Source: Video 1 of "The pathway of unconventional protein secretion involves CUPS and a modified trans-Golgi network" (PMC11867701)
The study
The authors starve budding yeast in potassium acetate, which triggers secretion of proteins lacking a signal sequence. Using mutants, secretion assays and live imaging, they study CUPS (compartments for unconventional protein secretion), marked by the peripheral Golgi/ER exit site protein Grh1, and their relation to late Golgi membranes.

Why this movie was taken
It is part of the basic description of Grh1-labelled structures late in starvation. Live cells expressing Grh1-2xGFP (green), with no mutation under test, were kept in 2% potassium acetate for 3 h and filmed by super-resolution confocal live imaging microscopy (SCLIM). Optical sections 100 nm apart were deconvolved and shown as a 3D view of one region (Region 1 of a figure). One panel; cell outlines are not shown. Time points are 20 s apart, played at 60× speed; no clock is printed. One grid square is about 0.82 µm; X and Y axes are drawn. The caption does not explain the white arrows.

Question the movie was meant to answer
How do the position, shape and number of Grh1-labelled structures compare over time in late starvation?

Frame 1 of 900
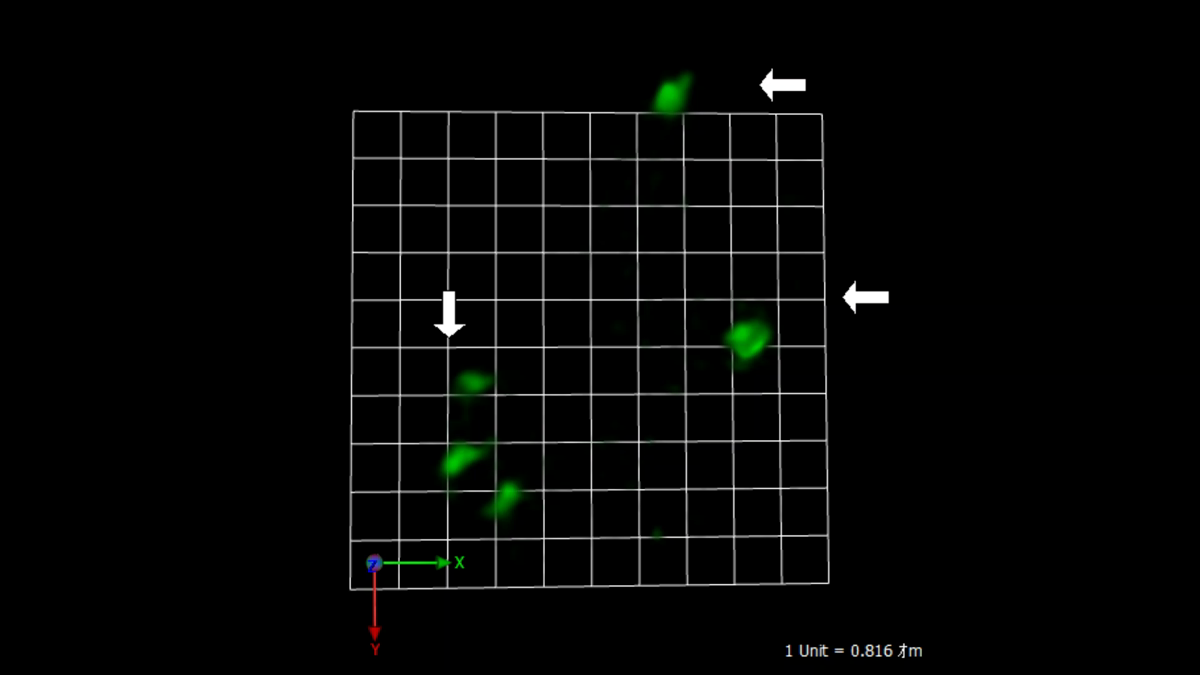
The yeast cells have been without nitrogen or a fermentable carbon source for 3 h, and their Grh1 is concentrated in a few large bodies, consistent with CUPS. Grh1 is the yeast GRASP protein, a peripheral membrane protein. In growing cells it sits at ER exit sites and early Golgi membranes, where COPII carriers leave the ER. Earlier work showed that starvation gathers Grh1 into one or two larger bodies per cell, the CUPS, and that Grh1 is needed to export proteins without a signal sequence, such as Acb1, which bypass the usual ER-to-Golgi route (PMC4868542). In that study's electron microscopy, CUPS were clusters of tubules and vesicles, about half of them engulfed by a saccule after 2.5 h of starvation; enclosure as a maturation step was inferred from such snapshots.

Here five main Grh1 bodies, each roughly 0.6–0.9 µm across, stand out against almost no dispersed signal, with only one faint small punctum. One body is rounded with a dimmer interior, suggesting Grh1 on a curved or cup-like membrane; the others are elongated or tapered. Three lie within about 2 µm of each other, perhaps in one cell, although one or two per cell is usual; without outlines I cannot assign them. The movie will test whether these late-starvation bodies stay fixed in number, place and shape, or keep remodelling, fusing or dividing.

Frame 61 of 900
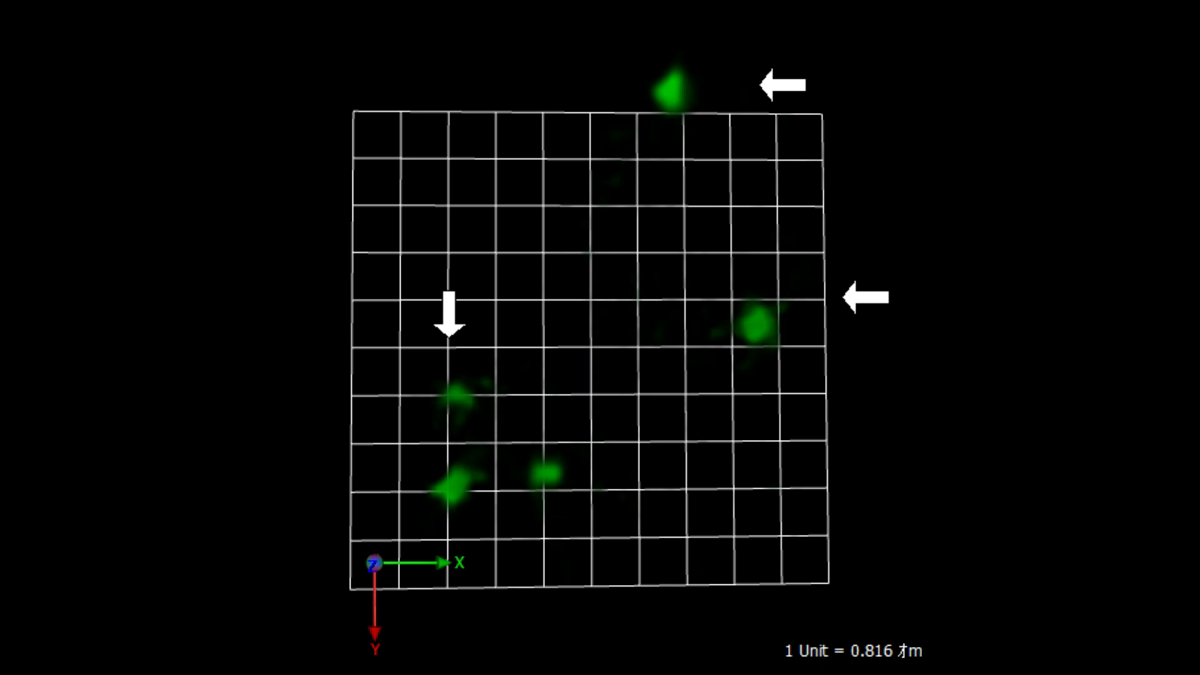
The starved cells keep their Grh1 in the same five main bodies over this interval, about 2 min if each 20 s time point spans ten frames, but the bodies are mobile and pliable. In the group of three, one body apparently jumps about 1 µm in the first 20 s while its nearest neighbour shifts only about 0.3 µm, so whole-cell drift cannot explain it. It then wanders back and forth, ending about 1.6 µm from that neighbour instead of 1 µm, with no lasting merger or split. The two isolated bodies stay within a few tenths of a micrometre, so confinement varies.

Every body changes outline between time points, with short protrusions coming and going. The rounded body's dim centre also comes and goes, weakening my reading of a stable cup. Probably these are flexible membrane clusters that deform and rotate; Grh1 exchange could contribute, but this label cannot separate these. The faint punctum has gone, perhaps dispersed or simply below detection.

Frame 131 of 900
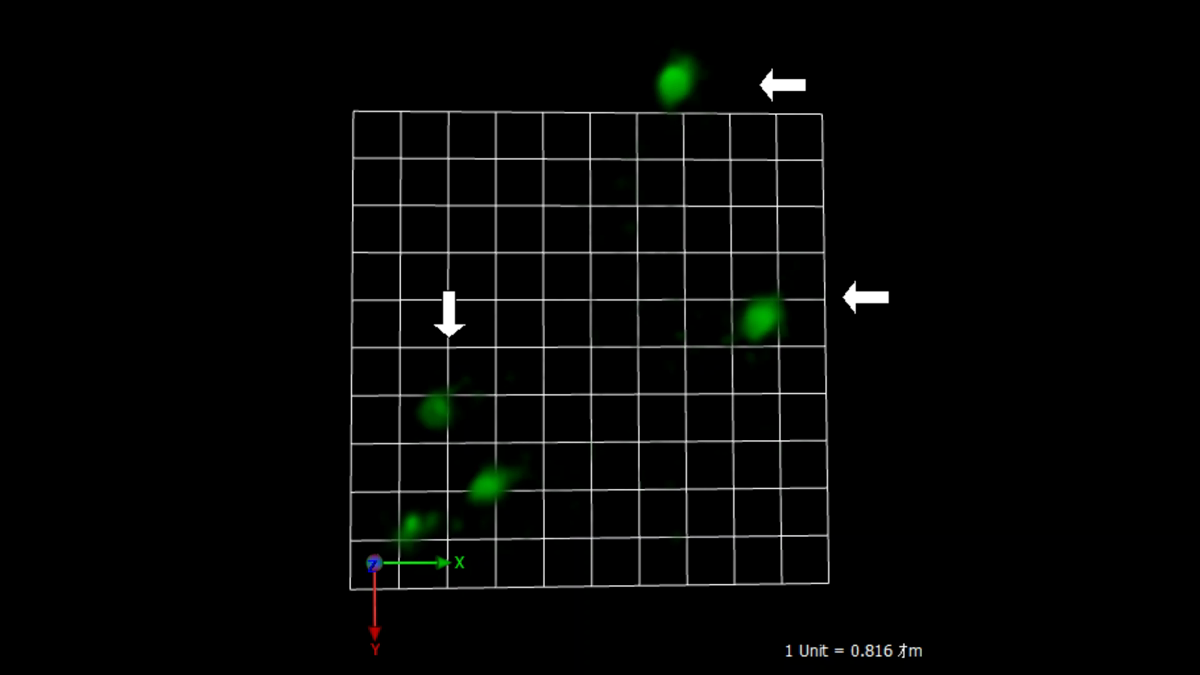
The starved cells still keep Grh1 in five main bodies about 2.3 min later, but the group of three rearranges. The smaller mobile body moves toward the larger one, to about 1.2 µm, then away again without merging. Over the last minute it swings round to the opposite side of the large one in three steps of roughly 0.9, 1.5 and 0.9 µm, staying about 1.5 µm from it. The large body stays more than twice as bright as the small one through the swing, so probably the small one made the journey and the two did not change places, though one label sampled every 20 s cannot prove it. Such steps suggest weak anchoring, whereas the two isolated bodies remain confined.

Dim centres appear briefly in one isolated body and in the mobile one, so cup-like or looped forms are probably transient and not unique to one body. A faint curved strand beside the group appears in one view during the swing and is gone 20 s later; it could be a tubule or a row of vesicles, but does not demonstrate transfer between bodies.

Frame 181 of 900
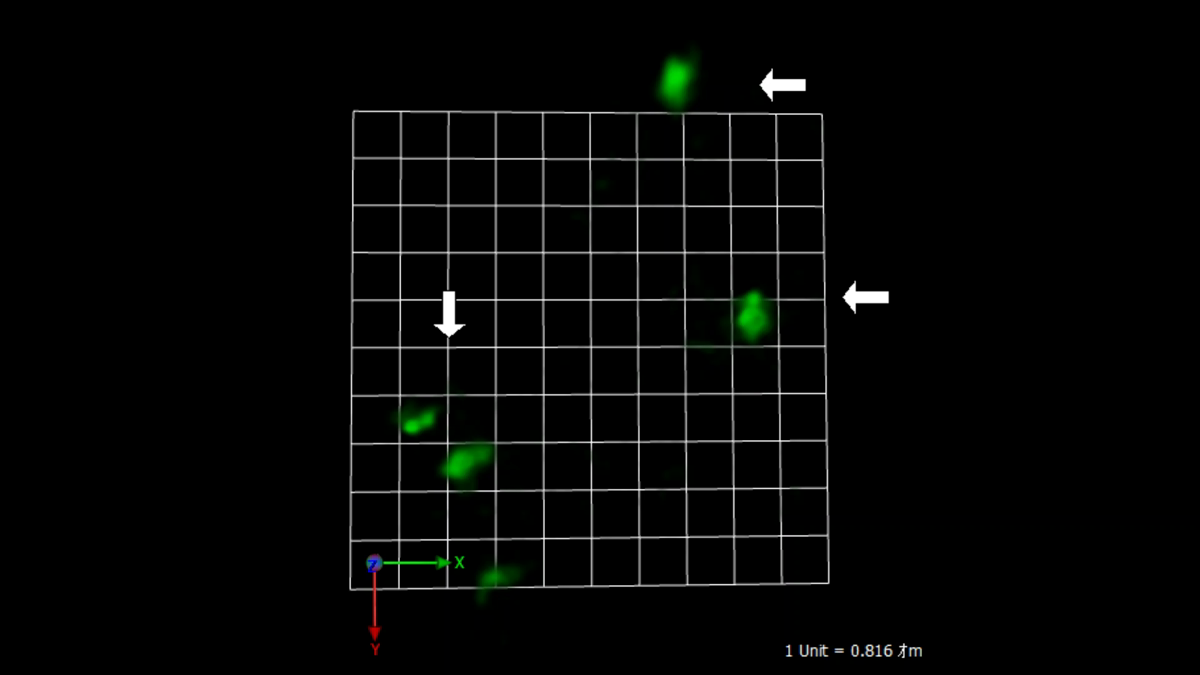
The starved cells keep five separate Grh1 bodies over this interval of just under 2 min, while the loose group of three continues to rearrange. The lowest body of the group moves most, about 1 µm toward the other side of the larger body, part-way back, then across again; it ends some 2 µm from that neighbour. The other two draw together, from about 1.6 to 1.1 µm, without joining. Reversals like these look more like weakly tethered wandering than steady transport, and proximity alone evidently does not make the bodies fuse. The group now spans about 3 µm, still compatible with one cell.

Their membranes remain pliable: the larger body of the group extends a beaded arm of roughly half a micrometre that shortens by the next time point. One isolated body ends as a small ring with an attached lobe, again a brief loop- or cup-like form. Many tails point the same way, so blur along depth may exaggerate some of them.

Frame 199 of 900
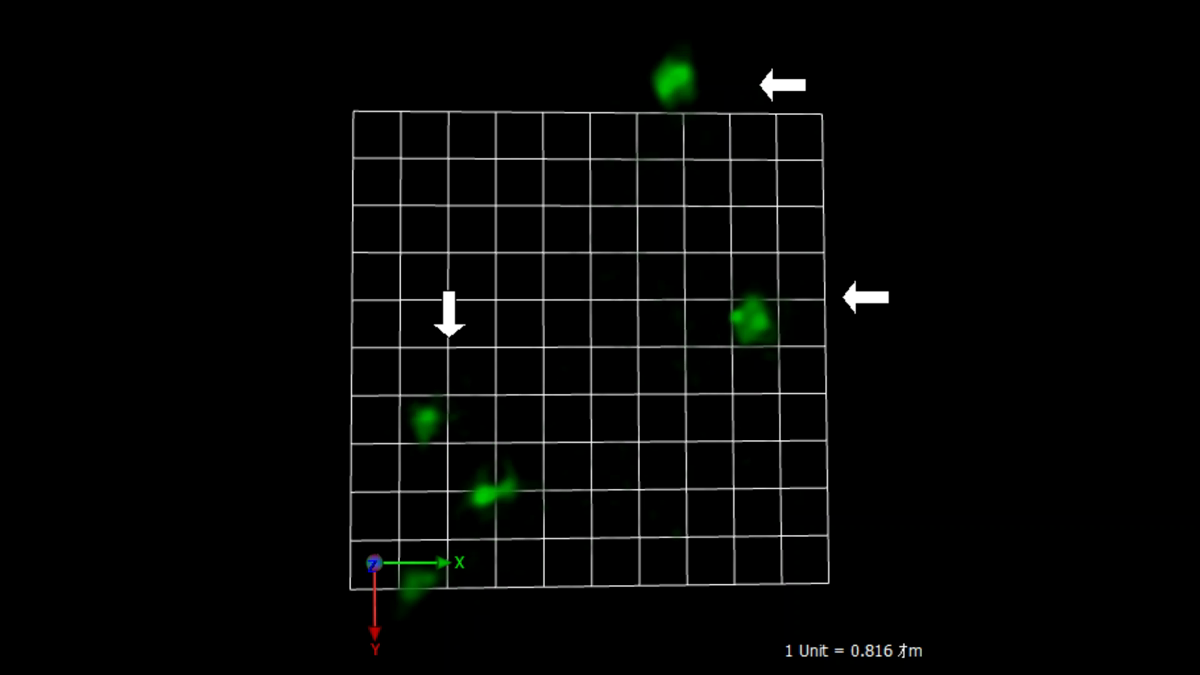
The starved cells keep five separate Grh1 bodies over roughly 40 s, but the loose group comes together and then spreads apart. The lowest body first approaches the middle one, closing the gap from about 2.1 to 1.4 µm. It then shifts about 1.2 µm sideways as the middle body moves about 0.6 µm the opposite way, while the third barely moves. Opposed movements rule out simple whole-cell drift, and the brief approach again ends without fusion. Probably the bodies wander through cytoplasm around a large obstacle such as the vacuole, which is unlabelled here.

The middle body changes from a broad mass into two joined lobes with thin projections, probably by bending or rotating; the lobes remain connected, so this is not division. One isolated body loses its ring-and-lobe form, becomes compact, then shows several bright spots around dimmer gaps, supporting a clustered, pliable membrane structure. The lowest body ends dimmer at its peak but covers more area, and its total signal does not fall, so it has spread or turned and has not measurably lost Grh1.

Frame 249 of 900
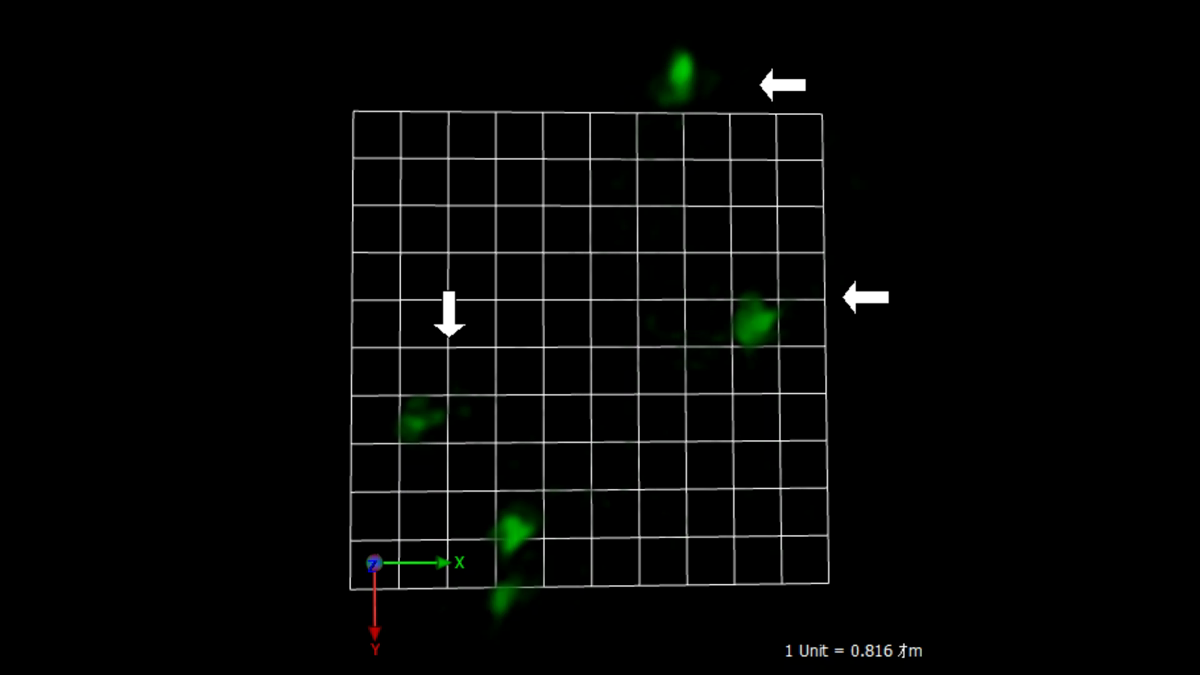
The starved cells keep their five separate Grh1 bodies over the next 100 s or so, while the loose group gathers and spreads again. Within 20 s the lowest body crosses roughly 1.6 µm to within 0.9 µm of the middle one. The two stay about 1 µm apart over the next two views without joining, separate to about 1.7 µm, then close to 1.1 µm. Even this longer neighbourhood does not produce fusion, so the bodies probably lack stable docking, though their membranes may still exchange small carriers that this label would miss.

After coming within about 1.2 µm of the nearly stationary upper body, the middle body moves away in stages, so their gap doubles to about 2.5 µm. This net movement in one direction could be cytoplasmic flow, actin-based motion or displacement by a shifting vacuole. The middle body also briefly forms an arc around a dim gap, then becomes compact, while a faint punctum lingers beside it in two views; budding is possible but not shown. The isolated bodies reshape in place, again suggesting tighter confinement.

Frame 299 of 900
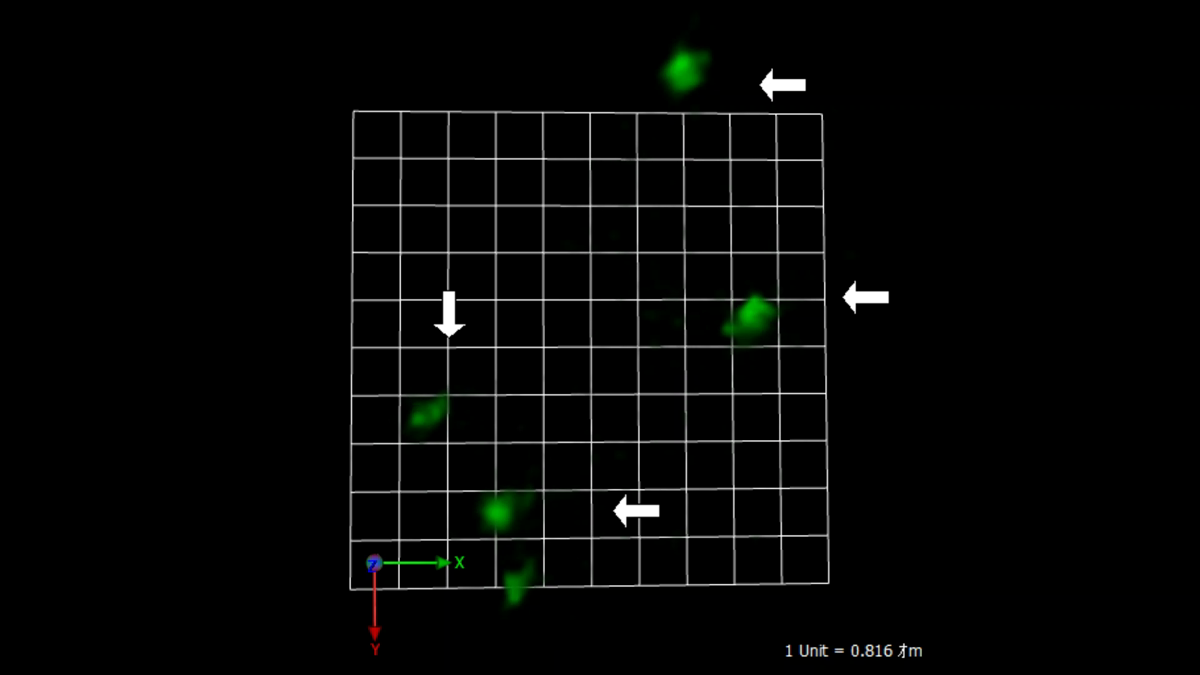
The starved cells still keep five separate Grh1 bodies after roughly 100 s more, despite the nearest thing to contact so far within the loose group. The lowest body first draws away from the middle one, to about 1.7 µm. It then closes to about 0.9 µm, a distance it has reached before, but now it stretches toward its neighbour, so their edges nearly meet across a haze of weak signal. By the next view they are about 1.3 µm apart again. Brief contact or membrane exchange is possible, but the haze could also be overlapping out-of-focus light. Each body leaves with about the brightness it brought, so any exchange of Grh1 was small and lasting fusion did not occur. This strengthens the view that collision alone does not merge these compartments.

The middle body bends into a hook, then becomes compact with a faint tail. One isolated body opens into a ring- or C-shaped form around a dim centre, then fills in and puts out a side lobe, while the topmost body changes from elongated to rounded. These isolated bodies reshape almost in place, consistent with flexible, perhaps tethered membrane clusters whose shapes last only tens of seconds.

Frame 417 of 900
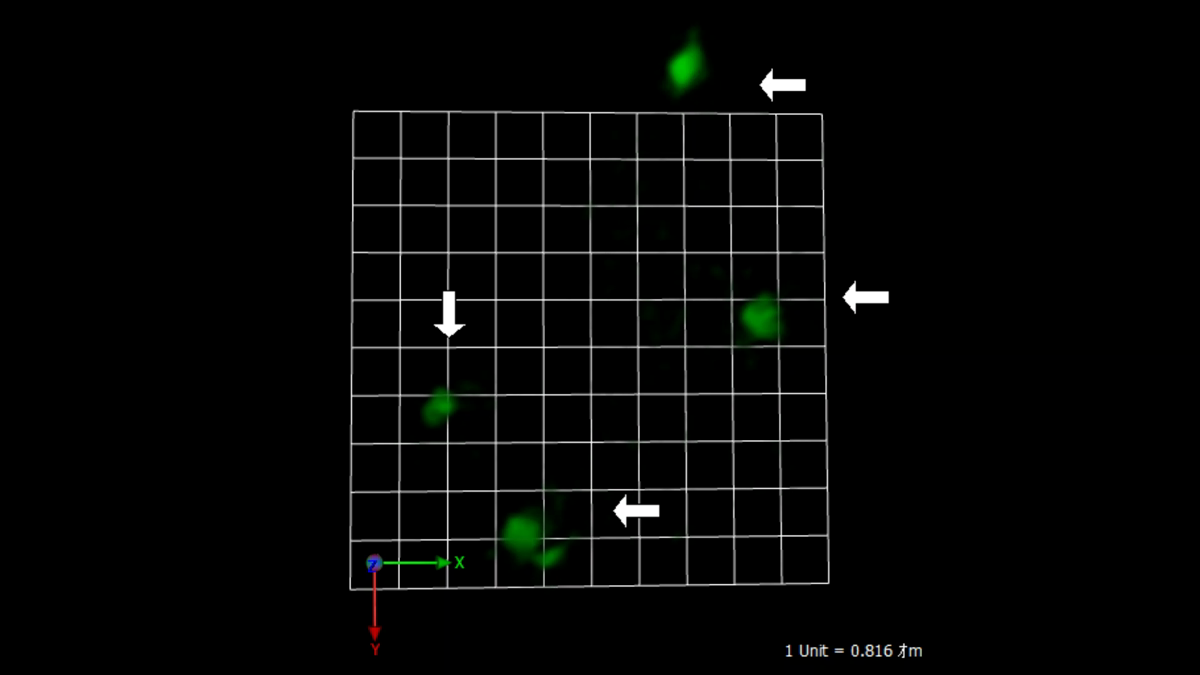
The starved cells' loose group now makes its closest approach, though five Grh1 bodies can still be told apart after about 4 min. The lowest body first hangs back at about 1.6 µm from the middle one, then drifts nearer. In the last 40 s or so both move toward each other, leaving their centres about 0.6 µm apart and their edges nearly touching. The middle body is now broad and rounded, with the lower one a small elongated piece beside it. This could be the start of docking or fusion, or just overlap in this view; previous approaches all reversed.

The lowest body nearly fades midway and then recovers, so its dimming is probably not lasting Grh1 loss; spreading or depth could explain it. The upper body of the group loosens into dim lobes with a faint satellite, then becomes compact again, as expected of a loosely held membrane cluster. The middle body passes through a horseshoe form early on, while the isolated bodies reshape almost in place.

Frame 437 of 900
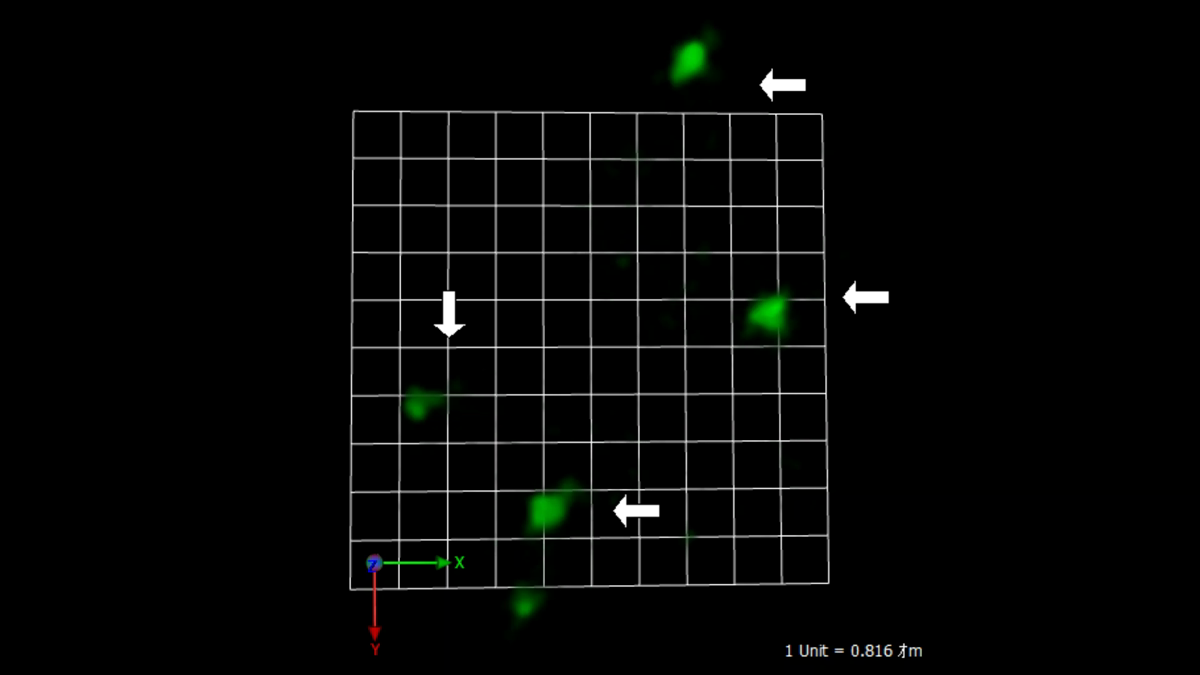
The starved cells' two closest Grh1 bodies come apart, so the near-contact in the last note did not lead to lasting fusion. Over about 40 s their centres separate from roughly 0.6 to 1.1 and then 1.7 µm. The middle body first retreats about 0.4 µm, then shifts sideways, while the lowest moves away and covers nearly 0.9 µm in the second step. Both bodies survive, so nearness, perhaps even touching, is not enough to merge them. Stable tethering or the fusion machinery may be missing, but brief exchange of membrane or Grh1 could still have occurred unseen.

The lowest body spreads into a dim, irregular patch as it leaves, then becomes compact again. The middle body stretches, then rounds up with a side lobe. The upper body of the group also dims and recovers in a lobed form. This reversible loosening again suggests flexible clusters, though rotation or depth could contribute. The isolated bodies stay nearly in place, one changing from broad and patchy to a compact wedge.

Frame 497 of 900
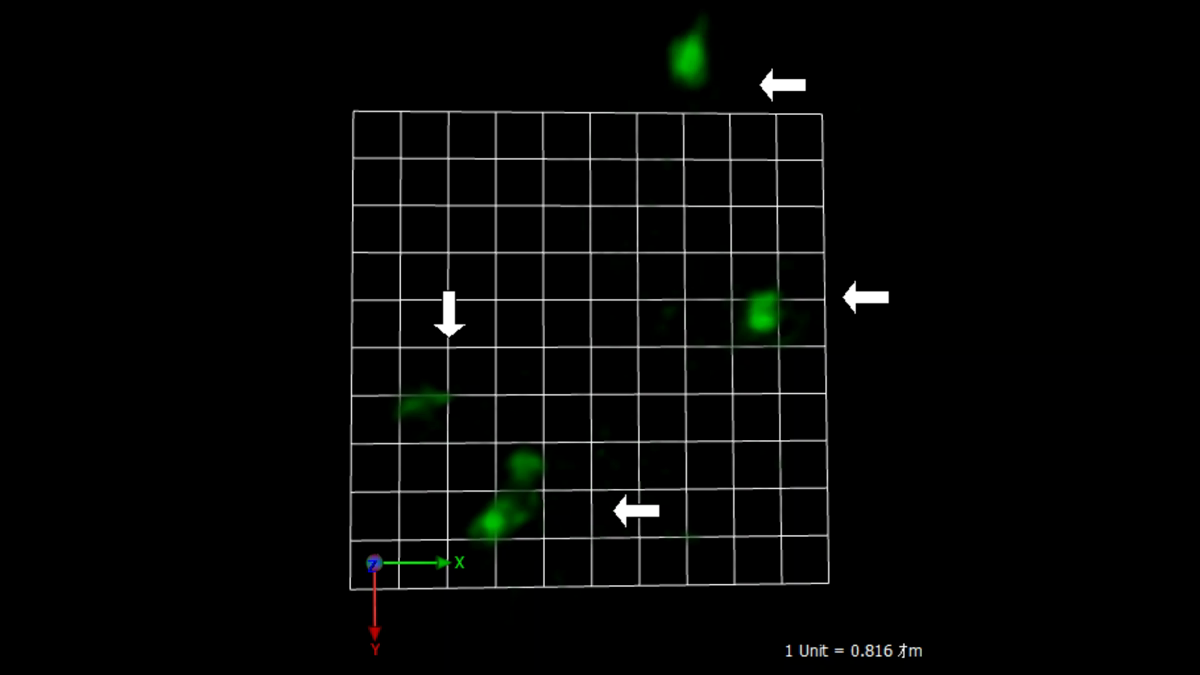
The starved cells keep five Grh1 bodies over about 2 min, while the smallest, lowest body works its way round the middle one in reversing steps of about 0.3–1.4 µm. It stays roughly 1.2–1.8 µm from its neighbour, as expected if it wanders weakly anchored through cytoplasm. In the last 20 s, a larger rounded body appears on the other side, about 1.1 µm from the middle body and linked to it by weak signal. Most simply, the small body travelled about 1.5 µm and spread or rotated. The middle body loses no signal in this step, which argues against the newcomer having split off from it, though an unchanged count still does not prove unchanged identities. The link may be a tubule, vesicles or overlapping blur.

The upper body of the group repeatedly loosens into dim strands and regathers, ending elongated. The isolated bodies reshape in place, one becoming two joined lobes around a dimmer notch, again fitting pliable, locally confined membrane clusters.

